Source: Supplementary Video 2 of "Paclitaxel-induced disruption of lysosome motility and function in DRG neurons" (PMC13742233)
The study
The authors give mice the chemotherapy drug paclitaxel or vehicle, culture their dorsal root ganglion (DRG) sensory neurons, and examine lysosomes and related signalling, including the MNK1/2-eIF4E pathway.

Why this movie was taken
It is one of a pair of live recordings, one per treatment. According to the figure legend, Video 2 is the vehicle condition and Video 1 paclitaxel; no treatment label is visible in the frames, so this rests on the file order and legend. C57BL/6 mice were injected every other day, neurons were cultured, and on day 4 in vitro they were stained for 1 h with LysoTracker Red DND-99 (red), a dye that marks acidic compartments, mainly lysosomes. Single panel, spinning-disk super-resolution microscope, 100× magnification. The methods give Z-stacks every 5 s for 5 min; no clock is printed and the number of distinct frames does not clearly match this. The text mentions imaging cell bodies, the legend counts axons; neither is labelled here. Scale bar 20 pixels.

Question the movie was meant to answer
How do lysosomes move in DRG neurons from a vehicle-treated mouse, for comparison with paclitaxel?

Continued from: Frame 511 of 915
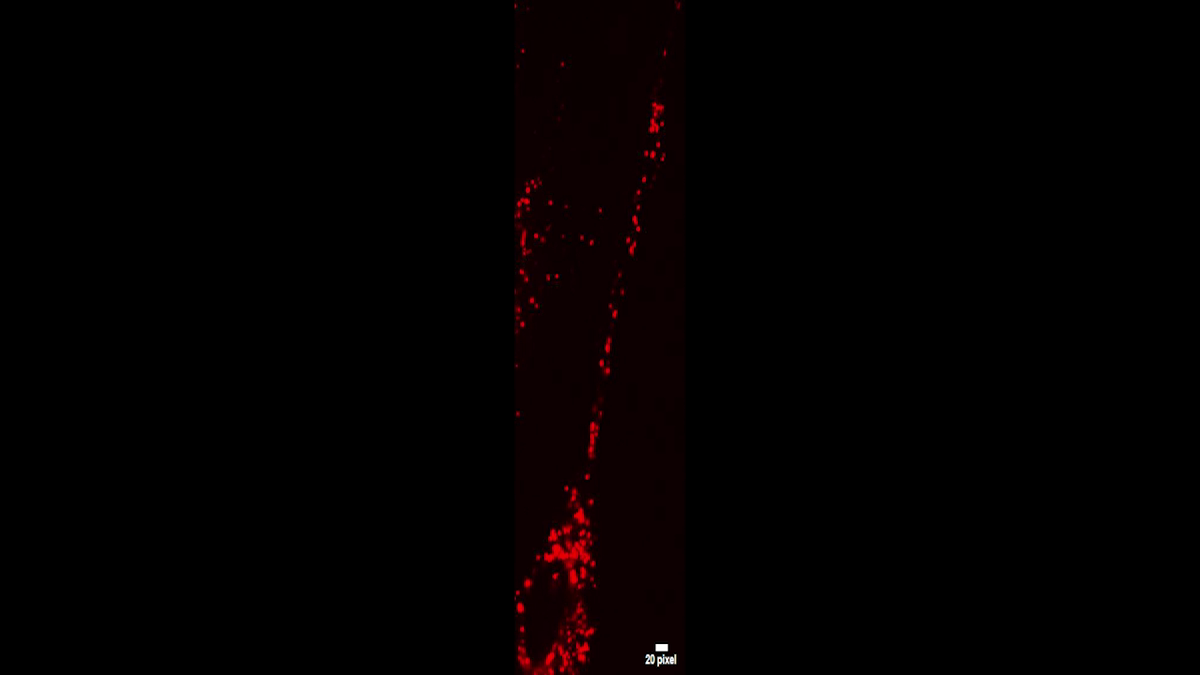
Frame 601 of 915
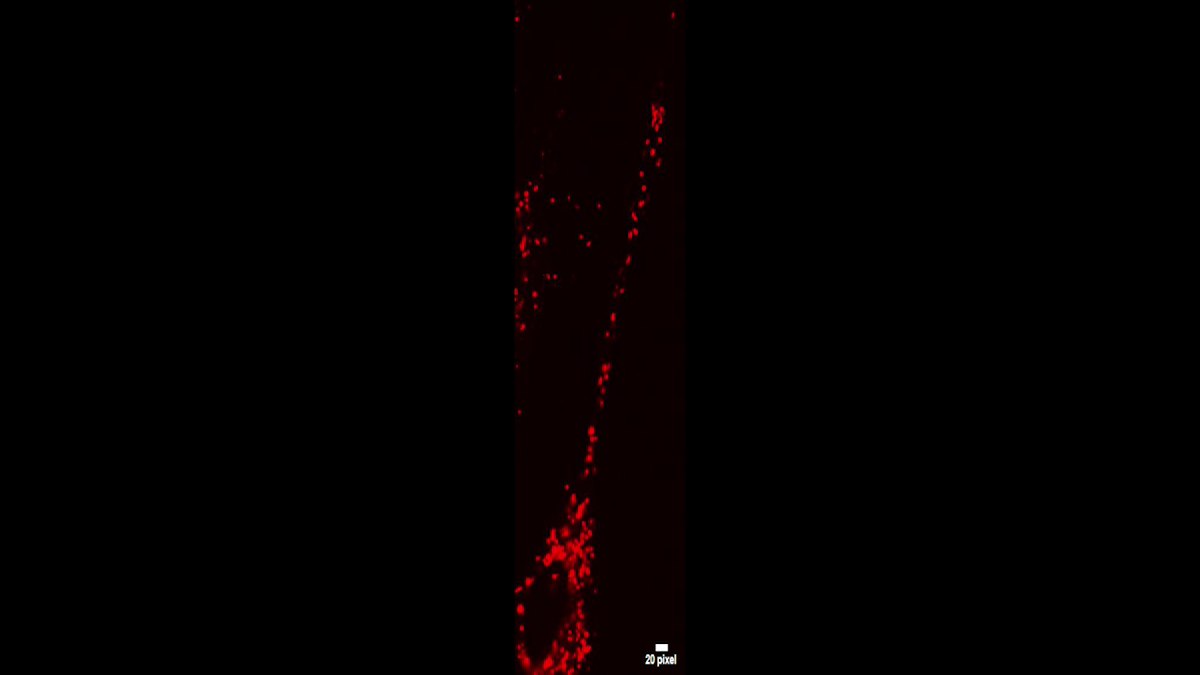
The process spreads its lysosomes out again: the gathered strings leak members toward the soma, so the last regrouping was temporary too. The mid-process file lengthens somaward, filling the space ahead of it, while another punctum apparently comes out from the soma side to meet it. Farther out, single puncta step from the chain into the bare stretch. Dynein probably dominates most of these moves.

The distal runner keeps going outward, but its steps shorten until it nearly stalls, as if it were losing motor engagement or meeting an obstacle.

At the neck, two puncta now seem to enter the taper in turn. The first reaches the upper cluster; a second, from the loosening soma-side group, follows in even steps about 5 s apart and lies at the cluster's tip by the end, when a third takes its place at the neck. Entry is therefore possible, not just repeated approach. The upper cluster briefly links with puncta along one flank of the taper, and its late stretch toward the process is probably this arrival rather than an outward move. The band's core, the punctum beside the nucleus and the puncta beside the process hold still.

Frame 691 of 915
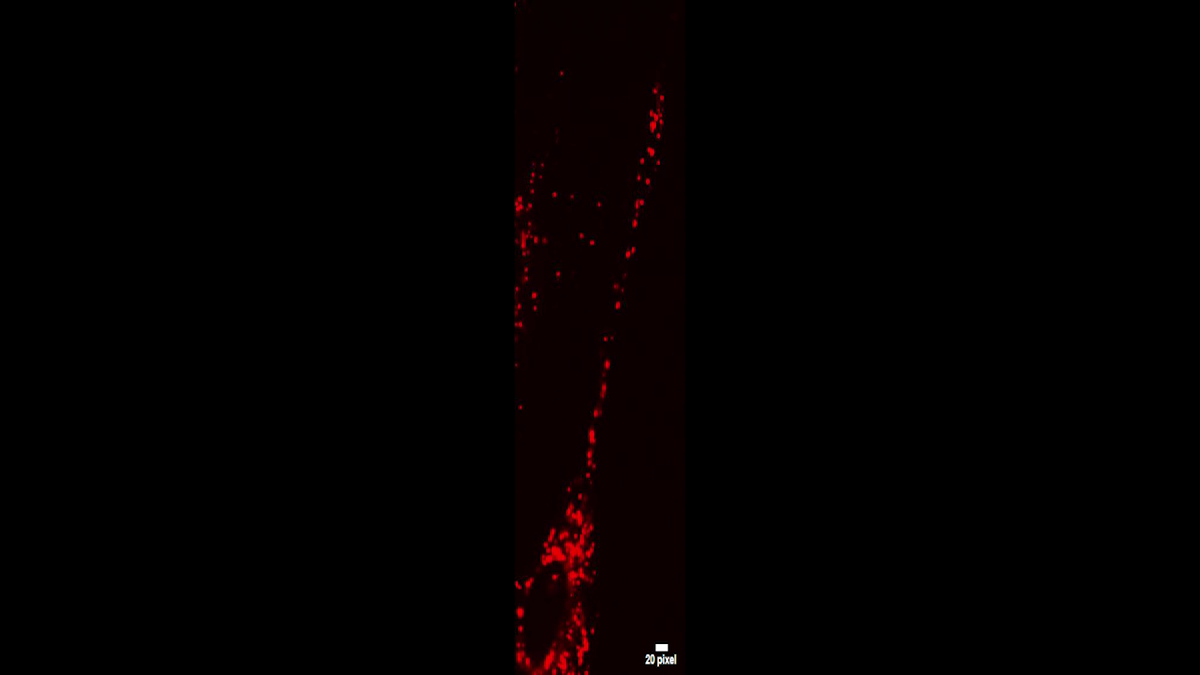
Lysosomes now cross from the process into the cell body, strengthening the earlier evidence for entry. Puncta appear at the neck on the taper's upper edge; one settles beyond it, while the upper cluster contracts toward the nucleus and then pauses. A punctum above the cluster follows later and joins it. If this cell is a neuron, dynein probably drives these inward moves. On its nuclear side, the dense band gathers in a satellite punctum, while the limb's outer member approaches its partner and backs away along the nuclear margin.

In the mid-process, the string steps somaward early and then nearly stops, spacing out rather than clumping. The outer chain creeps inward later, while the distal group's leading members shift outward. The distal runner barely advances before disappearing near the edge of the field, so exit or focus loss is possible.

The band's core and nuclear-side punctum hold still. Beside the process, one scattered punctum moves toward a neighbour and is lost, so not all of that population is fixed.

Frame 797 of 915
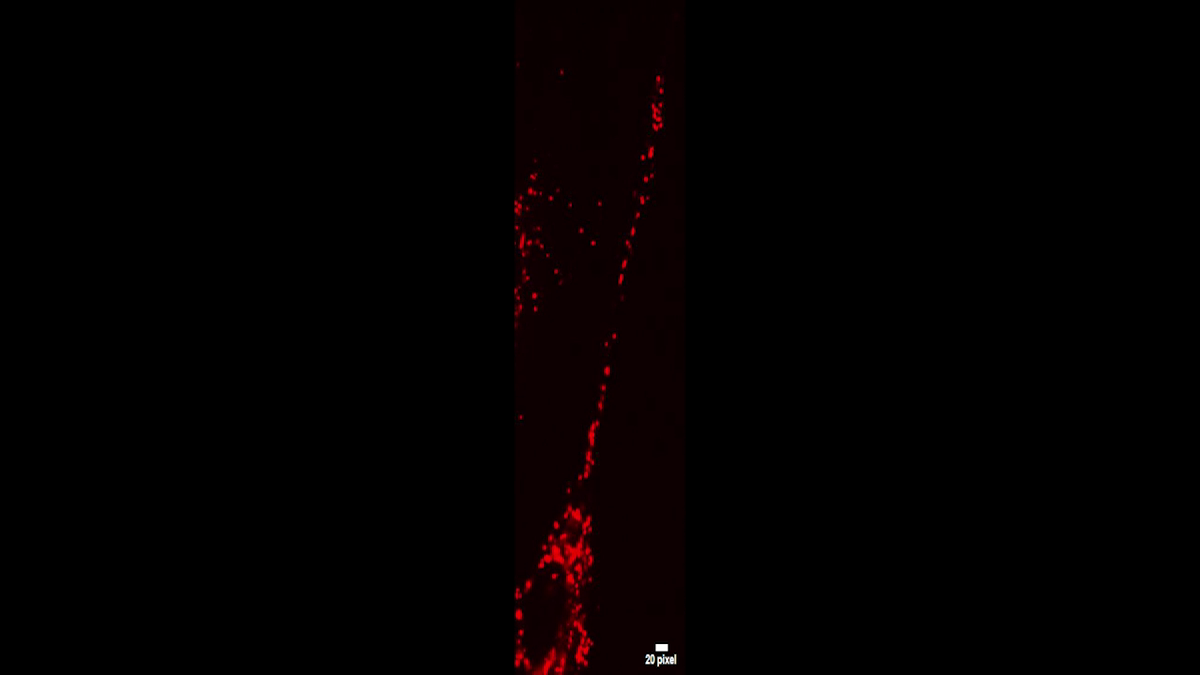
Lysosomes spread along the edges of the cell body while the process feeds inward traffic into its mid-process file. A punctum waiting in the bare stretch steps somaward and joins the file's outer end within about 15 s, and a dimmer one follows it. Farther out, a bright punctum ahead of the outer chain instead steps outward and probably rejoins the chain. Another later appears part-way across the bare stretch and moves inward; dim neighbours make its origin uncertain. If this is an axon, dynein probably drives the inward moves and kinesin the return to the chain, which bunches, then spaces out into a single file.

In the taper, a flank clump splits: its outer member creeps toward the upper cluster as inner ones trail toward the dense band. The band pushes a tail along the nuclear margin and keeps it, while the limb's outer member waits, then steps abruptly away, as if released from a tether. The band's core and nuclear-side punctum stay anchored.

At the neck, the punctum that had settled inside backs out in short steps and then stops, while another passes it going inward before it becomes indistinct. Entry to the cell body is therefore reversible.

One of the two puncta left from the trio beside the process shifts outward late, while its partner stays put.

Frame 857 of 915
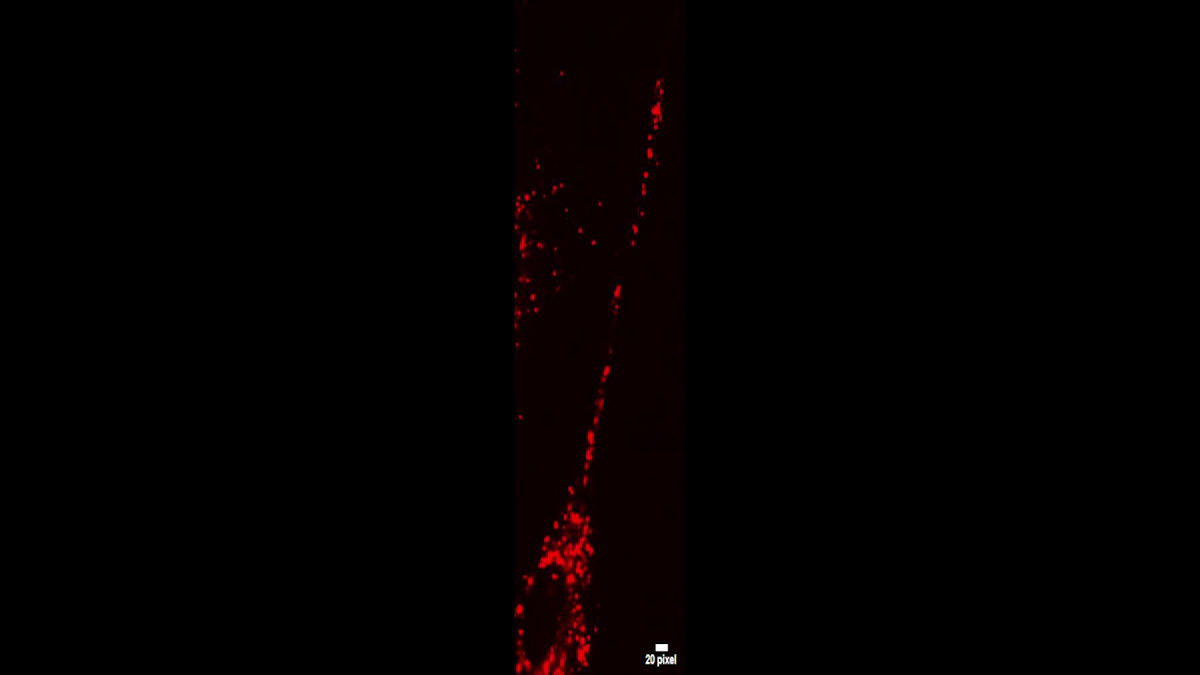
The process splits its outer chain of lysosomes, with neighbours going opposite ways. Inner members gather early into one bright spot that creeps somaward, while the next puncta outward stay back or edge away, opening a bare stretch. If this is an axon, dynein probably draws in the first set while kinesin or tethers hold the second. A bright punctum in the mid-process file barely moves throughout, and late in the interval the distal group releases puncta toward the soma.

At the neck, a punctum, apparently the one that had backed out, steps inward again and halts beside a stationary punctum on the taper's edge.

Along the nuclear margin, the limb's outer pair separates gradually. One member jumps late to the nearer large punctum but remains distinct beside it; the other slides toward the farther one, at the edge of the field, and is lost, so fusion is not shown.

The dense band's core is less fixed than earlier notes suggested: its process-opposite, inner part loosens into separate puncta while its flank arm flattens against the nucleus. The punctum beside the nucleus stays anchored.

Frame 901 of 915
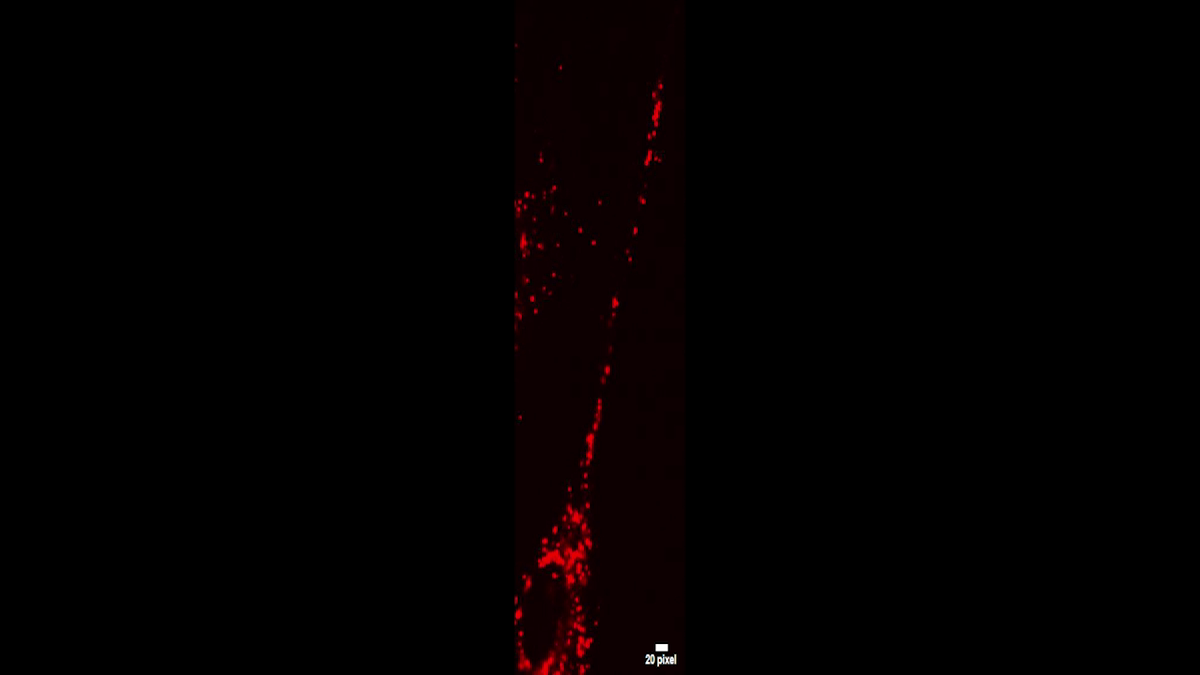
One lysosome now leaves the cell body's entrance as others still head toward it. The punctum that had halted on the taper's edge first holds still, then steps outward into the neck in two long moves, as if freed from a tether. If this is an axon, kinesin probably drives that exit. Because it apparently came in from the neck shortly before, this looks like shuttling at the entrance rather than clear supply from the soma store. Another punctum meanwhile steps from the process toward the taper.

In the process, the inner end of the outer chain creeps somaward across the bare stretch, and the bright spot ahead of it jumps the same way only at the end, which fits intermittent dynein-driven runs. A pair farther out shifts away from the soma early, while the mid-process file holds its place.

Inside the cell body, the dense band's loosened inner part gathers again, so that loosening was temporary. At the nuclear margin, the smaller punctum that had jumped to the large one stays separate from it, and another re-emerges near the farther large punctum; both favour close contact or overlap over fusion. The nuclear-side punctum stays anchored.

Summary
This cell keeps a crowded store of acidic organelles, mostly lysosomes, beside its probable nucleus and trades members with a long, thin process. Opposing motors, probably kinesin and dynein, would explain the intermittent, two-way steps; ARL8 can couple endolysosomes to either (PMC8938451). The file holds 61 distinct images, as expected from stacks every 5 s for 5 min, so 15 frames are about 5 s.

At frame 1, lysosomes sat in groups along the process. By 151-197 neighbours travelled in opposite directions. Mid-process organelles moved toward the soma around 241, reversed by 301, then gathered (377), dispersed (451), regrouped (511) and spread again (601). The clearest outward runs occurred at 301-601. Two puncta apparently entered the taper by 601. Another went in by 691, backed out by 797, and apparently returned by 857 and left again by 901.

The neck between process and cell body lost most of its lysosome signal by 301 and stayed sparse. The dense band exchanged members at its edges while a limb spread around the nuclear margin. Its core was only relatively anchored: from 1 to 901 the band and nuclear-side punctum shifted slightly toward the nucleus, while the distal group's tip extended outward. These opposite shifts argue against simple stage drift.

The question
The movie answers partly. In this cell, recorded as vehicle, lysosomes move in short, intermittent steps in both directions, mixed with pauses. Longer outward runs are rarer: one punctum beside the process sat still for about 100 s, then ran outward from 301, and another left the distal tip after 466. Each averaged roughly 3 of the scale bar's pixels per second over 35-40 s. Traffic stays active to the end, alongside a slow-moving perinuclear pool, as described in other cells (PMC4930482).

It cannot give directional fractions, because puncta overlap and identities are uncertain across 5 s gaps, and without a micrometre scale speeds stay in pixels. Cell type, axon identity and treatment are not labelled. In the companion recording, listed as paclitaxel, the lysosome pattern changes much less over 30 s (image correlation 0.83-0.89, against 0.43-0.57 in this cell body and 0.32-0.40 in this process). That cell is more compact and saturated and loses nearly half its signal, so one cell each cannot show a treatment effect.

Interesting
The stretch from the middle of the process outward loses over half its signal by 901, while the distal stretch rises slightly and the soma-side stretch by about a fifth, although the whole field dims by about a fifth. This suggests net redistribution toward both ends. Confidence is moderate, since focus could contribute; tracking LAMP1-tagged lysosomes in full volumes would test it.

Puncta repeatedly approach, enter and leave at the neck (377-901). In other neurons, contacts between endoplasmic reticulum and lysosomes in the pre-axonal region regulate axonal lysosome supply (PMC8302662). A similar gate here is speculative; imaging ER with an axon-initial-segment marker would test it. The limb that leaves the store and spreads along the nuclear margin might likewise follow perinuclear microtubules or ER.

Mid-process clumps repeatedly form and disperse (241-601). They could mark stopping places, such as microtubule ends or mitochondrial contacts, or just chance meetings. The cycling is fairly certain, preferred sites are not; kymographs from many cells with tubulin and mitochondrial markers would show whether stops recur at the same places.

